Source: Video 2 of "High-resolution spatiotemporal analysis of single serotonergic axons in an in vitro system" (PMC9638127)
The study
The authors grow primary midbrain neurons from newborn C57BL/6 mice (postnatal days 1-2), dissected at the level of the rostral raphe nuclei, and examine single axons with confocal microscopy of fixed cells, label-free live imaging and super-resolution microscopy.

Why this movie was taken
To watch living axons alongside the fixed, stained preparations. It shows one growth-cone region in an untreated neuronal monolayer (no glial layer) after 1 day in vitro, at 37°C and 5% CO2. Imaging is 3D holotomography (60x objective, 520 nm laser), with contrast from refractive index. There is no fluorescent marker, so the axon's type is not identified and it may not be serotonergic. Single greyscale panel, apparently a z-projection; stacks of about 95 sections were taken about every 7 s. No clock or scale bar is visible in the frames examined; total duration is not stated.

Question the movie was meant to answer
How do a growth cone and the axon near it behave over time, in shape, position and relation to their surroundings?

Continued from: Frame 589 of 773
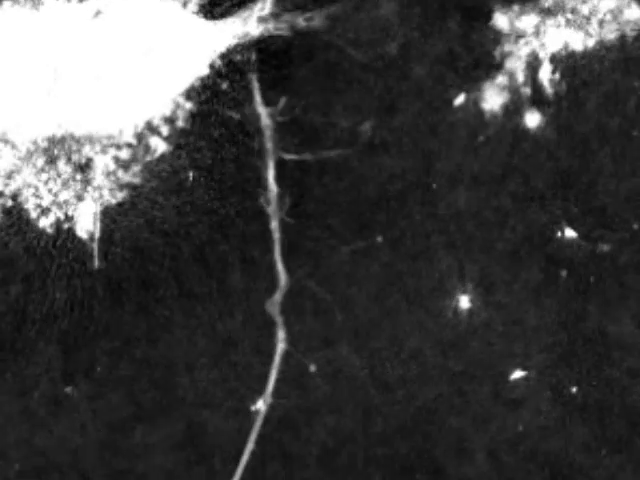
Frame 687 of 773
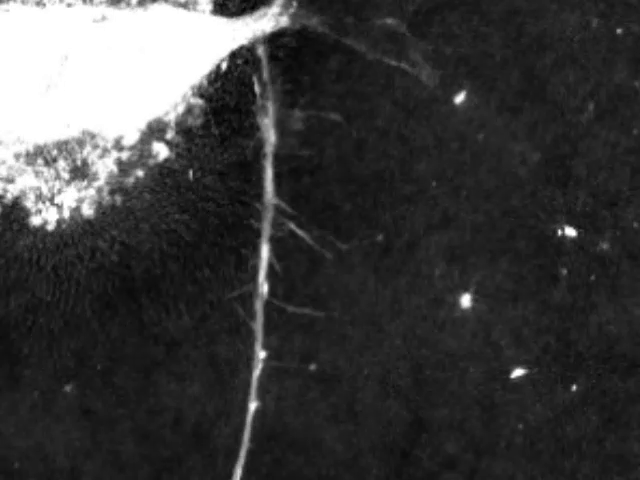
The axon makes its widest sway since joining the large cell mass, and straightens. Nearly its whole length first swings toward the mass, over the nearly fixed side knob, as the S-bend and its nub smooth out and the upper end slides along the mass's edge. It then returns as far outward before the lower shaft moves massward again. The upper end, meanwhile, comes back and runs more clearly into the corner, so the earlier faint stretch was not lasting detachment, and the contact itself probably slides. The whole shaft can therefore shift repeatedly without losing its hold. The old S-bend thread still reaches its stationary speck; it briefly kinks the shaft outward late on, then yields, so this tether still bears load but no longer sets the axon's shape.

The shaft sprouts vigorously: a veil and then a long filopodium face the mass, followed by a thick-based process reaching the old mid-shaft speck, which thins and separates into finer strands. Actin is probably assembling locally, but no branch consolidates. Dense beads along the shaft may be gathered organelles.

At the corner, faint strands give way late to another broad sheet. The mass's spike curls and disappears, while the aggregate leaves view.

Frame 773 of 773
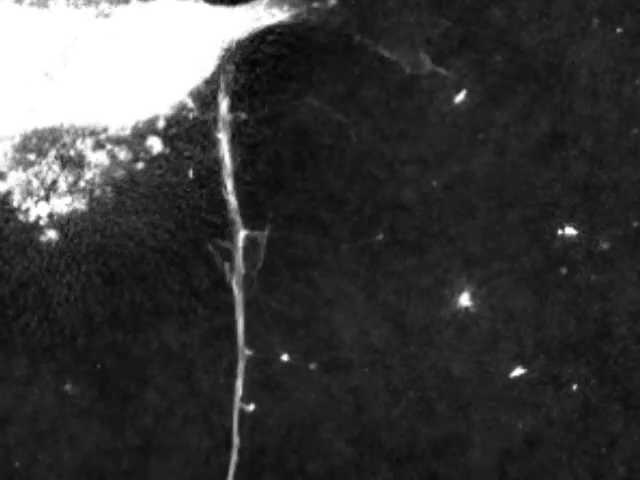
The axon loses its visible hold at the mass's corner, and its upper part draws closer to the mass's side. Until midway its end runs into the corner. It then appears briefly as a dense, blunt bulb and afterwards as a faint end separated by a gap, probably where the old contact slipped or released. A similar gap closed again earlier, so permanent detachment is not proven. Meanwhile a thin process at the mass's granular flank lengthens into a curved bridge to the upper shaft. The largest massward step comes as the bridge spans the two; the bridge then goes, and the shaft continues in smaller steps until its end rests near the mass's edge. The bridge may have pulled it across, though its owner is unclear and sliding tension alone could explain the move.

At the old S-bend thread, a dense bead leaves the shaft, returns to it, then leaves again and moves outward with reversals, ending more than halfway to the fixed speck. The thread is still visible beyond the bead for much of this time. Membrane or cargo moving along a persisting tether therefore fits better than the shaft-bound organelles suggested earlier or a simple one-way recoil. The stationary knob stands off on a stalk again.

Webbed filopodia form late at a new mid-shaft bend, but no stable branch is established.

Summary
A growth cone explores by extending actin-rich filopodia and veils. In other neurons, adhesion turns actomyosin force into traction [PMC4493769], and microtubules then consolidate new axon. The file repeats each image for several frames and holds about 181 distinct images. Times here assume one distinct image per 7 s stack, which the movie's lack of a clock leaves unconfirmed.

For frames 1–199 (about 5 min), the cone repeatedly changed direction with little advance. It moved forward by frame 297 (8 min), stalled by frame 397 (11 min), then advanced rapidly and joined the corner of a large cell mass by frame 427 (11.5 min). By frame 447 (12 min) the axon had swung toward the mass and straightened, probably because the contact carried tension.

During frames 469–687 (13–19 min), the axon swayed back and forth, often reversing from one image to the next, as side threads held, stretched or yielded. Its widest swing came between frames 589 and 687. Shaft filopodia came and went without forming a stable branch. Between frames 687 and 773 (19–21 min), the visible corner contact was lost and the upper shaft moved to the mass's side.

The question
The movie answers the question partly. It clearly shows that the cone remodels continually, advances in bursts and probes in many directions (frames 1–427), and that the axon behind it is mobile and carries filopodia (frames 427–773). It also shows the shaft moving against fixed substrate points while its end stays at or close to a neighbouring mass (frames 447–687).

It does not show what causes these changes. Forces, adhesions and cytoskeleton are inferred, attraction to the mass is unproven, and overlap with the dense mass hides which cell owns the corner structures. One unidentified axon cannot establish behaviour typical of serotonergic axons.

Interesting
1. The axon left lasting attachment points. One speck stayed where the neck had a bump at frame 397, and another where the shaft had a bump at frame 427; both later anchored threads (frames 447, 507, 551, 705). They could be adhesion or membrane remnants. Their fixed positions are clear; their nature is not. Membrane and paxillin labels, plus laser cutting of threads, would test this.

2. Filopodia reached the shaft in two ways. Sprays made at the cone twice slid rearward along the shaft (frames 177–199 and 353–397), while later tufts appeared far behind the cone (frames 551, 773). Rearward actin movement might carry the first, and local tension or adhesion might trigger the second. The movements are clear, but the causes are speculative. Lifeact imaging while pulling the shaft with a micropipette, or inhibiting myosin with blebbistatin, would test them.

3. The axon moved from the mass's corner to its side as a thin bridge appeared (frames 735–773), with its largest step while the bridge spanned the gap (frame 757). A second contact may have captured it, but sliding tension alone could do this; confidence is low. Sparse labelling of the two cells in different colours would show who owns the bridge, and cutting it would test whether it pulls.

